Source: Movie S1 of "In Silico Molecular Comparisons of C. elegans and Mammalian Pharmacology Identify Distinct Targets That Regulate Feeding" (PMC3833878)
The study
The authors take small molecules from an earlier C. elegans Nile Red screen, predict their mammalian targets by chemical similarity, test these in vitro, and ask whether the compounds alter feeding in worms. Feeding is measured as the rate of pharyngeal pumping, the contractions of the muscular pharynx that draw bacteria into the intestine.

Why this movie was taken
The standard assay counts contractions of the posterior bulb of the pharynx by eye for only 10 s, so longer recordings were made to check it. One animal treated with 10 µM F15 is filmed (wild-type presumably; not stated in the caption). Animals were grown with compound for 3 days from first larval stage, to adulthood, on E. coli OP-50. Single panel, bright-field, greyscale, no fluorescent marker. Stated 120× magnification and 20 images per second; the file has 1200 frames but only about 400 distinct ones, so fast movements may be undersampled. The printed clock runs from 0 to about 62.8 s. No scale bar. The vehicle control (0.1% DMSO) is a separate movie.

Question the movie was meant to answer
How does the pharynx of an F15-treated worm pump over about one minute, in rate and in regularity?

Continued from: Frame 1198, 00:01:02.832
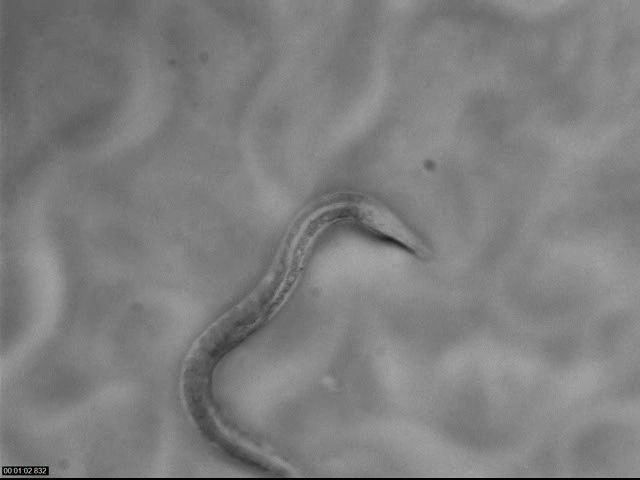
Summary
The pharynx takes in bacteria by contracting and relaxing; the grinder in its terminal bulb crushes them before they enter the intestine. In this F15-treated adult the grinder moves rhythmically wherever the bulb can be followed, at about 4.5 cycles a second in the first seconds, about 4.1 by 8–12 s, 3.7–4.0 between about 20 and 46 s, and roughly 4.3 at the end. Motor neurons set the pump rate in other work, while separate circuits move the body. The worm alternated short backward and forward movements until about 15 s, then advanced about one and a half clear-head lengths until 23.6 s. It backed until about 32.7 s, with a pause near 26 s, probed with its head, and crept forward until 41.4 s. A second long reversal ended at about 49.2 s, and the nose then bent away from its old groove. The head hooked by 51.9 s, and the neck followed. A short reversal from 55.7 s and a near-still spell until 59.5 s interrupted this turn, which then resumed. The bends mostly followed one track, so body-wall muscles remained coordinated after three days in F15, probably through alternating AVA/A-type and AVB/B-type drive.

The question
The movie answers it in part. The pharynx pumps at about 230–270 per minute, inside the 200–300 usual for feeding adults (PMC11427329). The best spell, 35.7–41.4 s, runs near 230 per minute and stays within about a sixth of a cycle of a constant beat over some 22 pumps, with no dropped pump. The beat is readable for a little over half of the minute; in the rest, chiefly the fast part of an advance, the fast part of the second reversal and the turn, the bulb is too faint, so short pauses there cannot be excluded. Images examined were 0.1 s apart, so a true rate above about 4.8 per second would read too low: 3.9 could in principle be 5.6 per second, but that would be unusually fast for this animal. In the vehicle movie the clearest bulb views, within about 39–48 s, give about 4.3–4.5 per second. With one animal each, and rates in the F15 animal spanning that value, no F15 effect on rate or regularity can be claimed; a large slowing or an arrest is not seen.

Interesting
1. Pumping continued during backing, most clearly at 27–30 s and 42–46 s (fairly sure). In other work a tap lowers pump rate (PMC10973875), so these reversals were probably spontaneous. The reversal at 55.7 s began just after the plate moved, but other plate movements were not followed by backing, so confidence in a link is low. Scoring reversals and pumping together on stationary and tapped plates, with F15 and vehicle, including touch-defective *mec-4* animals, would test it.

2. The pump rate fell from about 4.5 to 3.8 per second over the first half minute and was higher again at the end (moderately sure, since the early rate is near the sampling limit). Changing food signals or arousal might do this, which is a guess. Faster recording of many animals, with and without F15 and in serotonin-deficient *tph-1* worms, would show whether the drift is real and drug-related.

3. Two long reversals had different endings: that of 23.6–32.7 s led to head probing, that of 41.5–49.2 s to a shallow turn that survived an interruption. I am fairly sure of the sequence. The turning bias might persist in SMD or RIV activity, which is a guess. Calcium imaging with posture tracking would test it, and many animals would show any F15 effect.

